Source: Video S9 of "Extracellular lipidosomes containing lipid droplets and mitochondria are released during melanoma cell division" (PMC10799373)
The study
The authors culture FEMX-I cells, an aggressive human melanoma line derived from a lymph node metastasis, and use electron microscopy, confocal imaging and live imaging to study their lipid droplets and large lipid droplet-containing particles found outside the cells.

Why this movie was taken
It is one of the live recordings made to follow such extracellular particles and nearby cells over time. The cells are native FEMX-I, with no drug treatment mentioned, growing on fibronectin-coated glass-bottom dishes at 37 °C and 5% CO2. Grey is phase contrast; red is LipidSpot 610, a dye for neutral lipids that accumulates in lipid droplets. It is a single-panel, widefield time-lapse taken with a 20x objective. The clock at top right is in minutes and runs from 0 to 284, about 2 min per frame over 143 frames. Scale bar 10 µm.

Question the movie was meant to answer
What happens over time to particles lying outside the cells, and how do the neighbouring cells and their red-labelled lipid droplets behave?

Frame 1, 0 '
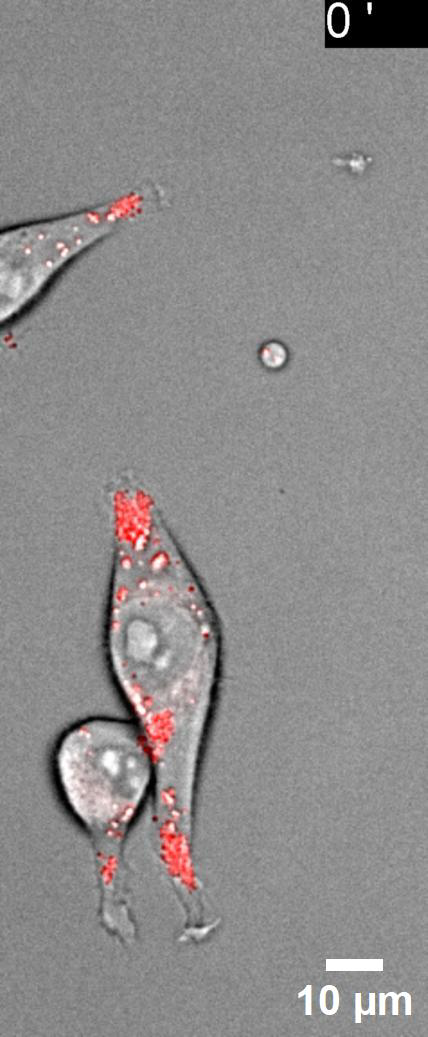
These melanoma cells store neutral lipid, mainly triglycerides and sterol esters, in droplets that form at the endoplasmic reticulum. Each droplet has a single phospholipid coat carrying proteins that control lipid storage, breakdown by lipases and contact with other organelles. In other cells, motors carry droplets along microtubules, and their fatty acids feed mitochondria or membrane synthesis. The experiment asks whether such lipid also exists outside cells, inside released particles, and whether those particles persist, move, break up or are taken up by neighbours.

At the start, the central cell is attached and elongated, about 80 µm long, with a large nucleus and prominent nucleoli, as expected of a cell making many ribosomes. LipidSpot shows its droplets packed mostly into the two tapering ends, with scattered larger bodies between; transport or trapping in the narrow processes could produce this polarity. A further droplet patch lies exactly where the rounder cell touches the central cell's base, so either cell could own it. The rounder cell and the cell at the edge of the field also carry droplets in their processes, and thin ruffled membrane at the tips suggests active protrusion. Between the cells lies a round particle about 4.5 µm across, with a LipidSpot-positive spot at one side and a fainter one near its middle, as if it encloses a little stored lipid. It touches no cell, so its origin is unknown: it could be a shed vesicle, a cell fragment or an apoptotic body.

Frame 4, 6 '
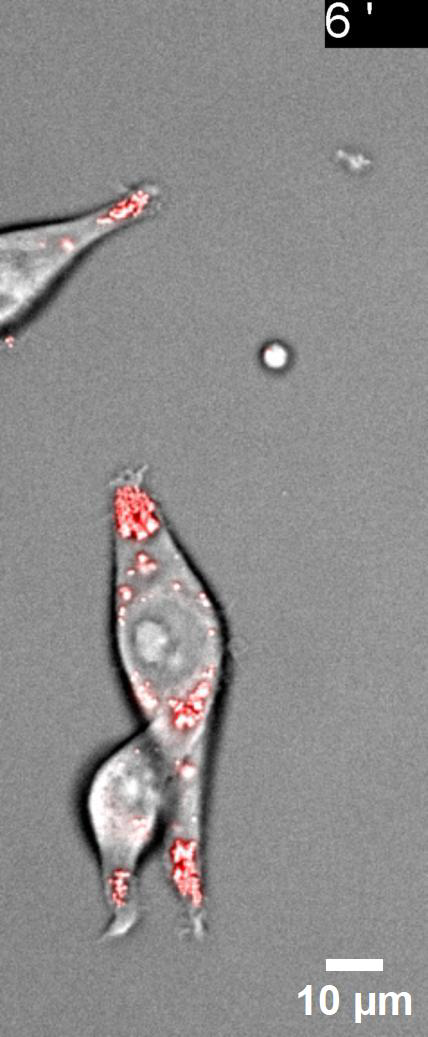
The smaller cell is reshaping against its neighbour and starting to push a process across it. Its rounded body tapers into a wedge that runs over or under the central cell's stalk, while the body itself shifts several micrometres toward its other process, where droplets gather into one compact group near the tip. Actomyosin tension and remodelled adhesions probably drive this.

The droplet patch at the contact moves about 6 µm, roughly 1 µm/min, and stays at the point of the advancing wedge. It therefore probably belongs to the smaller cell and marks its new leading end, although overlap makes ownership uncertain. Carriage with the advancing cytoplasm or microtubule motors could each move it. In the central cell, the clusters at both ends persist although their ruffles reshape every frame, so droplets appear held there while the membrane keeps exploring. A brief protrusion from its flank at 4 min does not last.

The extracellular particle stays intact and untouched. Its fainter LipidSpot signal and brighter centre could reflect a focus change, so they do not show lipid loss.

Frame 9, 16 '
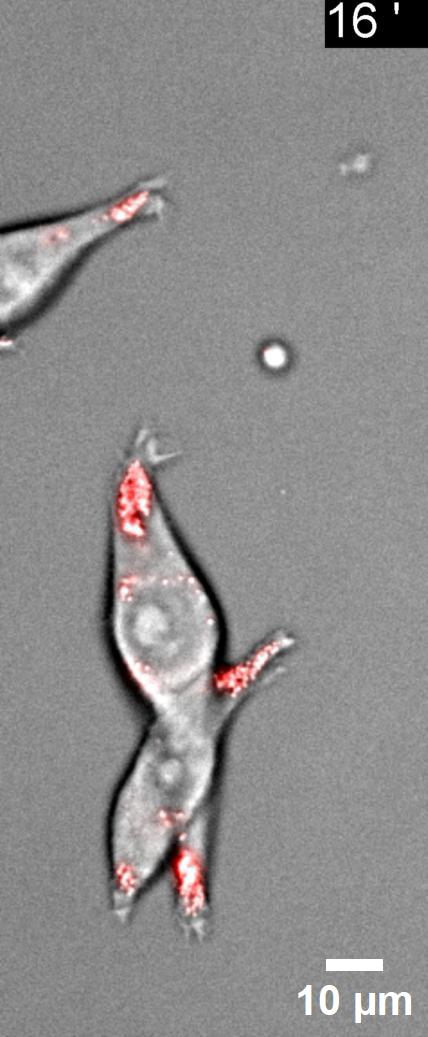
The smaller cell now appears to be crawling across its neighbour's stalk. Its wedge lengthens into a process on the far side, and its nucleolus shifts several micrometres toward the crossing, so the cell body is following. The droplet patch keeps moving along this cell's axis and leaves none behind at the central cell's base, which supports its place at the smaller cell's leading end. The smaller cell thus carries droplets at both ends, like its neighbour.

The membrane leads. A small ruffle at 8 min becomes a broad, thin lamella about 10 µm long by 12 min, probably driven by branched actin. Droplets enter it at 14 min, and by 16 min it has narrowed into a process holding a string of them. The cluster's centre advances roughly 1 µm/min, slow enough for carriage with advancing cytoplasm, though microtubule motors could contribute.

The central cell keeps its end clusters. The extracellular particle remains intact and untouched.

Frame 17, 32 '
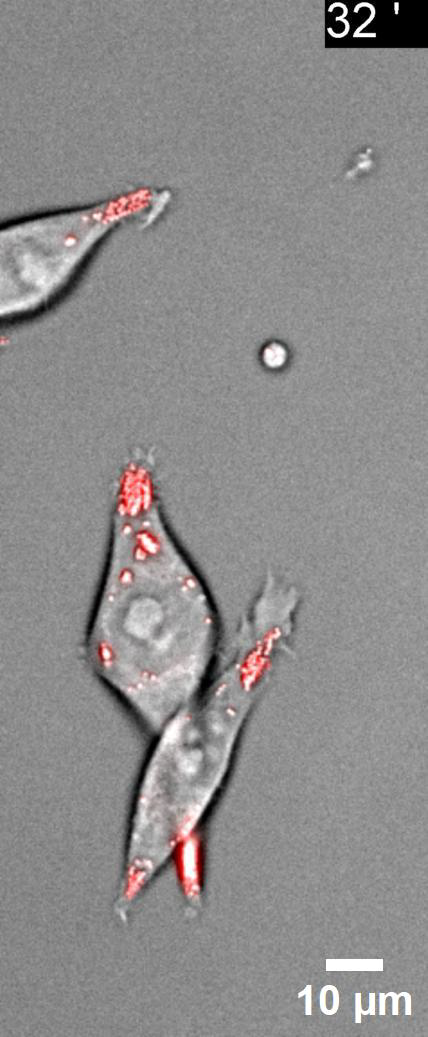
The smaller cell is stretching into a spindle across its neighbour, and a sharper boundary at the crossing supports two separate cells. Its rear tip stays anchored while its nucleolus advances about 4 µm and its leading process swings to align with the body. From 18 to 26 min the front makes only small ruffles; a broad lamella then spreads at 30–32 min, probably by renewed actin assembly. The droplet cluster moves only 2–3 µm overall, well below its earlier rate, and a few droplets lie behind it. Droplets thus keep to the base of the protrusion without entering the thin lamella, whose shallow, actin-filled space may exclude them.

In the central cell, droplets along one edge gather where a side protrusion appears at 24 min and then shrinks, leaving a corner. Larger droplet bodies also appear between its nucleus and front cluster, perhaps by transport or clumping, though sharper focus contributes. Its tail shortens slightly and narrows, compacting its droplets, which suggests tension.

The extracellular particle remains intact and untouched; its new granularity may be focus.

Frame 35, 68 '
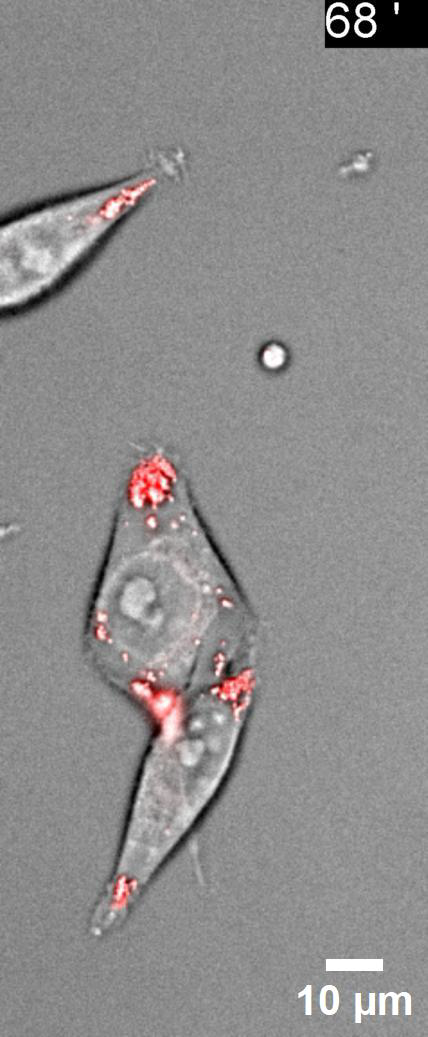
The central cell is retracting its tail, dragging that end's lipid droplets back to the cell body. The tail cluster stays near the tip until about 44 min, then crosses the smaller cell and reaches the base of the nucleus by 62 min, roughly 25–30 µm at about 1.5 µm/min. A thin strand, probably a retraction fibre, marks where the tip was. Tension followed by adhesion release, with actomyosin contraction, would explain this, the droplets riding with the cytoplasm. The blurred LipidSpot during the crossing suggests the tail lay out of focus, probably above the smaller cell, which therefore crawled beneath it.

The cell body meanwhile widens, ruffling along its side at 44 min and meeting the smaller cell's front by 68 min. That front loses its broad lamella by 38 min and its droplets back up slightly, while the opposite tip ruffles and extends: the smaller cell's advance has stalled and its polarity may be shifting.

The extracellular particle remains intact; its LipidSpot reappears at 38–44 min then fades, arguing against lipid loss earlier.

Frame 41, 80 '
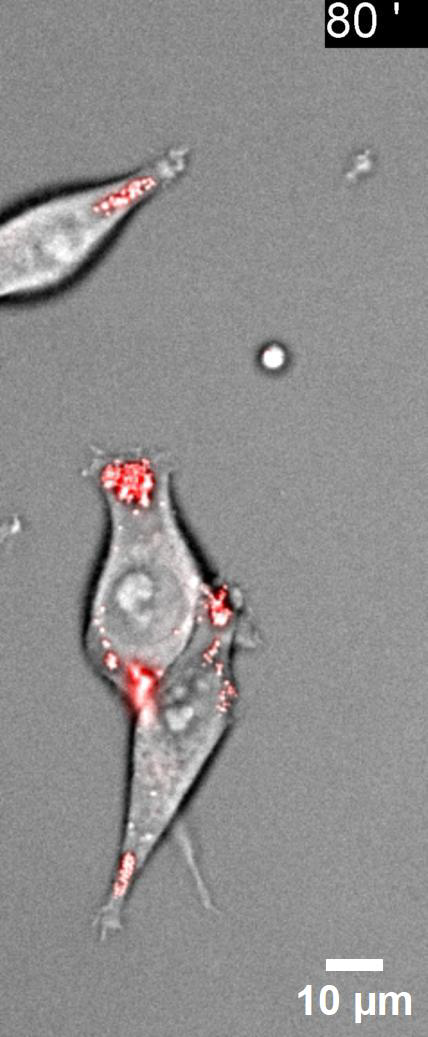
The smaller cell has resumed its advance and is sending its leading process along the central cell's flank, so the stall I described was only a pause. Droplets string out of its front cluster at 70–72 min, and by 74 min many have regrouped about 15 µm ahead. That is roughly 2.5 µm/min, faster than before; afterwards they hold near the new tip while others trail behind. Some moving while others stay suggests microtubule motors, though flow into the process could also sort them. The nucleus follows by about 5 µm, and a thin lamella spreads beside the process.

The central cell narrows into a pear shape while ruffling broadens its front; its retracted tail droplets stay compact at its base. Some of the widening I assigned to it was probably the neighbour's process.

The strand by the smaller cell's rear lengthens outward, which weakens my retraction-fibre reading and favours a thin protrusion. The extracellular particle remains intact and untouched.

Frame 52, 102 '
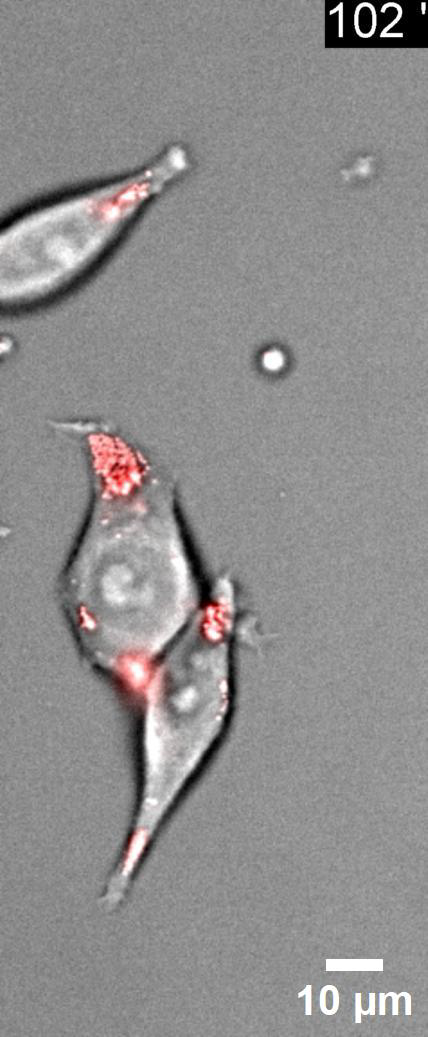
The central cell is now crawling as a unit, away from the end where its tail retracted. Its nucleus moves about 4 µm and its base follows, so tail retraction seems to have left one dominant front. That front bends to one side after 94 min, and its droplets stretch into the new taper, probably following the cytoplasm. A side protrusion at 88–94 min is withdrawn. The base cluster blurs while the front cluster stays sharp, suggesting it sits higher, above the neighbour.

The smaller cell pulls in its rear: tip and droplets move about 5 µm toward the nucleus, mostly after 84 min, and the body narrows, consistent with actomyosin tension. Its nucleus advances about 3 µm, but its front gains little. Trailing droplets join the front cluster by 88 min, then this holds or slips back slightly. The thin side strand vanishes between 94 and 98 min, probably by rapid retraction.

The extracellular particle remains intact and untouched.

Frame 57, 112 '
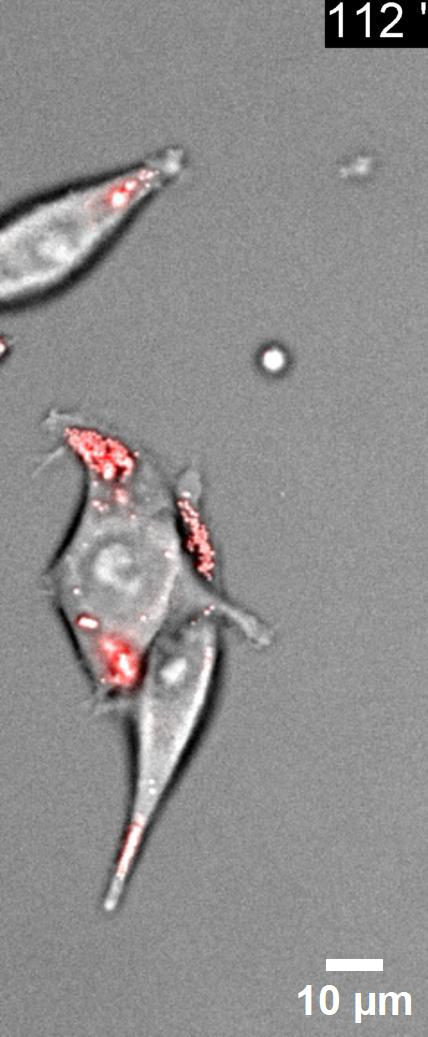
The smaller cell has begun another advance along its neighbour's flank, and its membrane again moves before its lipid. A thin lamella extends roughly 15 µm by 106 min, probably by branched actin assembly, with a droplet already inside it. The main cluster then follows, with its fastest step, about 6 µm, between 108 and 110 min, and strings out along the narrowing process by 112 min. Droplets therefore do enter the lamella as it becomes a process; motor transport and cytoplasmic flow both remain possible. The nucleolus advances about 5 µm while the rear tip stays put, so the cell stretches and its rear retraction pauses. A second, droplet-poor protrusion persists to the side; its base merges with the contact zone, so either cell could own it.

The central cell's nucleus advances a few micrometres and its front keeps bending. Its base droplets become resolvable by 112 min beside fine new protrusions, suggesting that end is settling off the neighbour onto the substrate. The extracellular particle remains intact and untouched.

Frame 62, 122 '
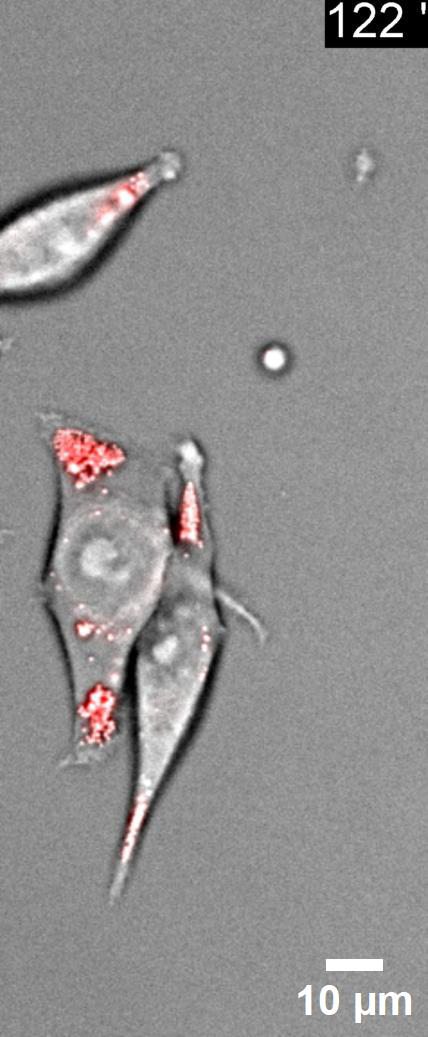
The central cell is rebuilding a protrusive end where its tail had retracted, so it is becoming bipolar again; my reading of one lasting dominant front no longer holds. Small ruffles at that base spread into a lamella by 118 min, and the base droplets follow about 9 µm away from the nucleus, changing from a blur to separate droplets. This supports the end settling onto the substrate, probably with new adhesions, while its nucleus and front cluster barely move.

The smaller cell's front fans into a thin sheet toward its neighbour, its droplets spreading sideways into it by 118 min. By 120 min the sheet collapses into a narrow process and the cluster compacts, slipping back about 3 µm, probably under actomyosin tension. Its nucleolus still gains about 4 µm and its rear droplets advance. The side protrusion thins to a strand whose base now joins this cell's edge, suggesting it owns it.

The extracellular particle remains intact and untouched.

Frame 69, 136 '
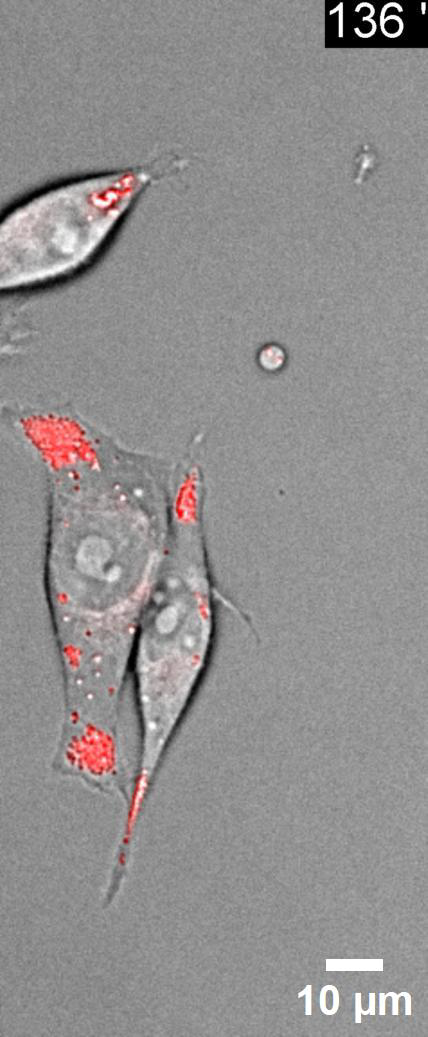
The central cell is pulling itself out in opposite directions around a nearly still nucleus, which strengthens the view that it has two competing protrusive ends. Its base lamella broadens while the droplets there move outward about 6 µm, mostly before 130 min. The front cluster holds until about 126 min, then shifts roughly 5 µm with its own lamella. Some droplets trail off the base cluster and stay scattered toward the nucleus, so the store does not move as one rigid mass. Probably the cytoplasm carries most droplets outward, while the stragglers lack motor engagement or are tethered, perhaps to ER.

The smaller cell's nucleolus advances steadily by about 5 µm while its rear tip stays put and its front gains little, so the nucleus is catching up. A lateral spike at its front at 128 min does not last.

The extracellular particle remains intact and untouched. Its LipidSpot returns from 132 min as droplets in the cells also change appearance with focus, indicating retained lipid rather than new uptake.

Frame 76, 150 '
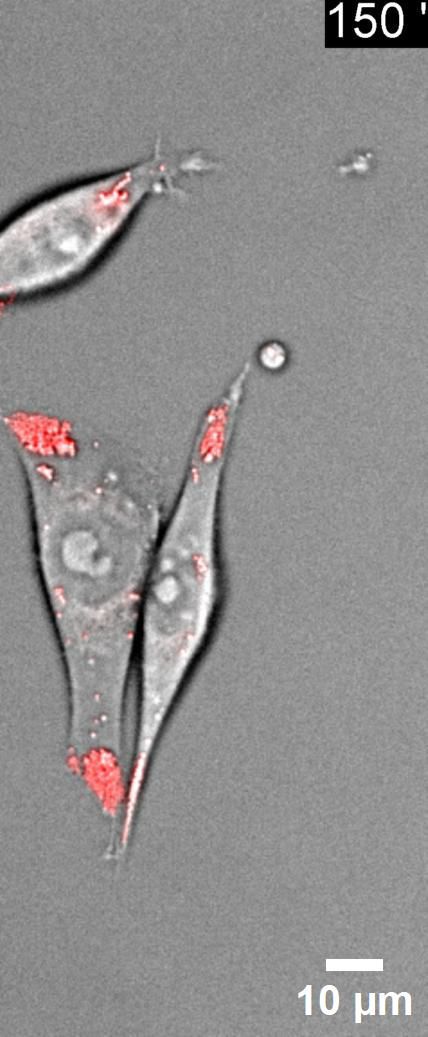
The smaller cell has pushed its front off its neighbour's flank and up to the extracellular particle. A rounded ruffle at 138–140 min spreads by 144 min into a broad lamella that already holds droplets. By 146 min this narrows into a process ending at the particle, about 19 µm gained in 6 min, consistent with actin-driven spreading followed by contraction. Brief contact is possible, though the particle's halo could hide a small gap. The tip then draws back a few micrometres, and the particle stays round and in place, with no visible uptake or tugging. One approach does not show attraction.

Droplets string along the process, then regroup behind its tip. The nucleolus advances about 6 µm, the side strand disappears by 140 min, and the rear tip retracts late, so front, nucleus and tail move in sequence.

The central cell keeps stretching: its end clusters move roughly 4 and 6 µm apart from the nucleus while its base lamella narrows to a taper, probably under tension.

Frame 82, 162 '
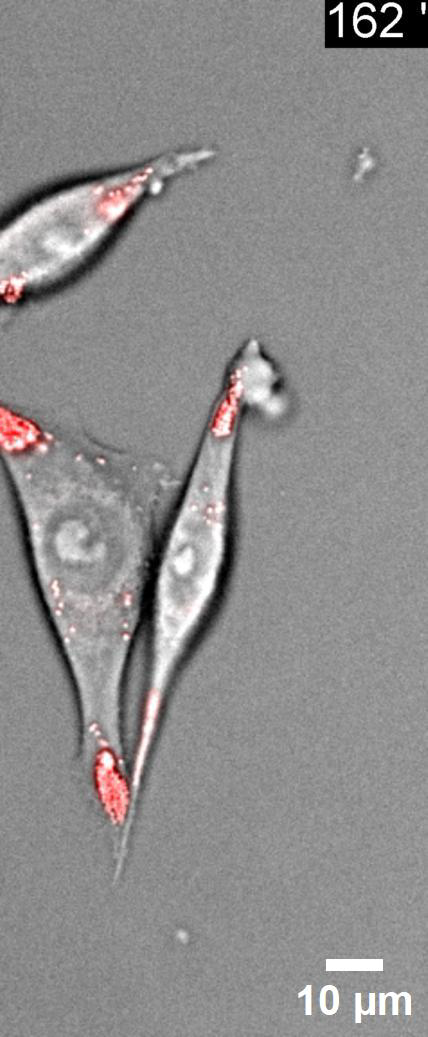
The smaller cell has now physically engaged the extracellular particle and appears to have moved it. Its tip first draws back and thickens at 152 min, then swells into a bulb by 156 min and sends a fine spike to the particle at 158 min. By 160 min a ruffled sheet meets the particle, which is still round and in the place it has held to within about 1 µm from the start. By 162 min its round outline is gone from that place, and a lobed, blurred mass lies on the cell side of it, with a round knob about 9 µm back toward the cell body. The knob could be the particle carried rearward on actin-rich membrane, as in phagocytosis, or a fold of the ruffle with the particle lifted away, so uptake is not shown. Contact after two approaches still does not prove attraction.

Behind this front, the nucleolus advances about 6 µm, the droplets beside it separate and move forward, and by 162 min the front cluster enters the ruffle's base. The tail's droplets travel roughly 12 µm toward the nucleus while a thin thread remains behind, perhaps its emptied tail or a strand of the central cell, which suggests cytoplasm drains forward before the adhesion releases.

The central cell's front cluster moves outward by about 5 µm, absorbing nearby droplet bodies, while its base cluster compacts.

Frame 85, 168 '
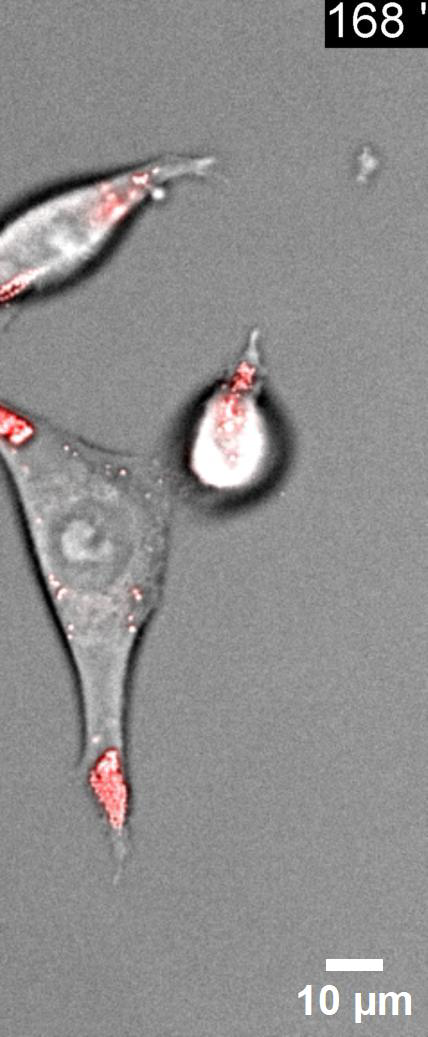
The smaller cell's tail has let go and the cell has recoiled onto its front. Between 162 and 164 min its rear end jumps about 50 µm toward the leading end, while the front tip stays put. That speed, at least 25 µm/min, suggests sudden adhesion failure under tension, with elastic recoil and actomyosin contraction. Its nucleolus moves forward about 12 µm, and the body becomes a thick, phase-bright teardrop. Mitotic rounding is unlikely to have started this, since the nucleolus is still visible just after the snap. By 168 min droplets lie inside the body behind a shrunken front cluster, probably drawn back as the process shortens and perhaps mixed with tail droplets.

A round bright body about 6 µm wide lies against the front at 164 min, close to where the knob was, shrinks against ruffled membrane by 166 min, and is no longer separate at 168 min. The particle's original place is bare by 168 min, so the particle was moved and not simply hidden there. Engulfment is plausible, but a retracting bleb, or a particle lifted off or concealed by the cell, remains possible.

The central cell's exposed flank edges slightly into the vacated space. A thin extension remains at its base where the thread lay, so that thread belongs at least partly to the central cell.

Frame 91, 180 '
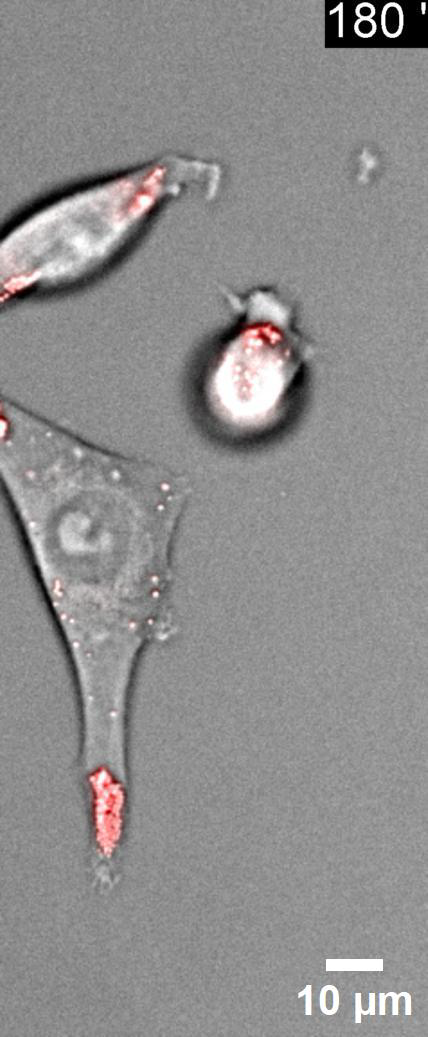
The smaller cell is turning its recoil into forward movement, drawing its body up behind a rebuilt front. The body advances about 12 µm in 12 min, fairly steadily, and stays thick and phase-bright, which suggests it remains poorly spread. Its front swells at 172 min, throws a hooked sheet to one side at 174 min and withdraws it by 176 min. A broader ruffle with a fine spike follows by 180 min. A brief protrusion at the opposite end, at 172–174 min, is also lost, so the original polarity wins. Continued ruffling makes mitotic rounding less likely.

Its droplets stretch into the hooked sheet, then gather as a cap at the new front's base, while others stay in the body. No separate extracellular particle reappears. Its original place was still bare at 170 min, before the body moved over it, so the particle must have been taken in, held against the cell or lifted away; the thick body would hide it in the first two cases.

The central cell spreads its freed flank by 3–4 µm, with short-lived ruffles and a few droplets near the new corner. Its base cluster moves about 4 µm outward while the nucleus stays put.

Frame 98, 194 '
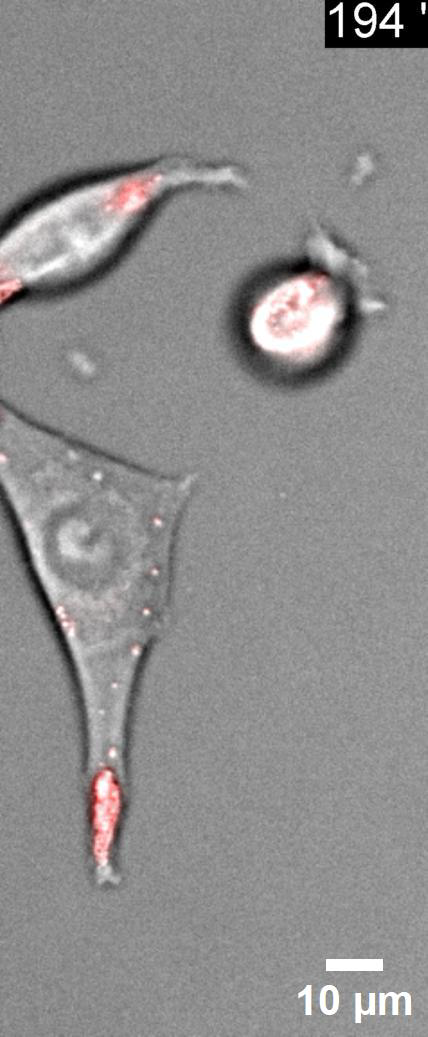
The smaller cell loses its front and builds another facing a new direction, while its nearly round body keeps advancing, roughly 13 µm in 14 min. Three separate protrusions project at 182 min, but by 184 min they have largely collapsed and the droplet cap has fallen back into the body. Contraction outpacing adhesion would explain this. A small protrusion at 188 min, turned about 45° from the old front, grows into a forked ruffled sheet by 194 min, so the polarity I said had won was only temporary. Droplets now ring a paler centre, probably the nucleus. Renewed ruffling argues against mitosis without excluding it.

The edge cell's hooked ruffle becomes a narrow process extending about 4 µm, while its droplets slip back slightly, so membrane can advance without lipid. The central cell's freed flank turns concave between corners, suggesting tension between adhesions; its base cluster narrows.

A new particle, without evident LipidSpot, appears between these two cells at 192 min, perhaps settling from the medium. The earlier particle's fate remains unresolved.

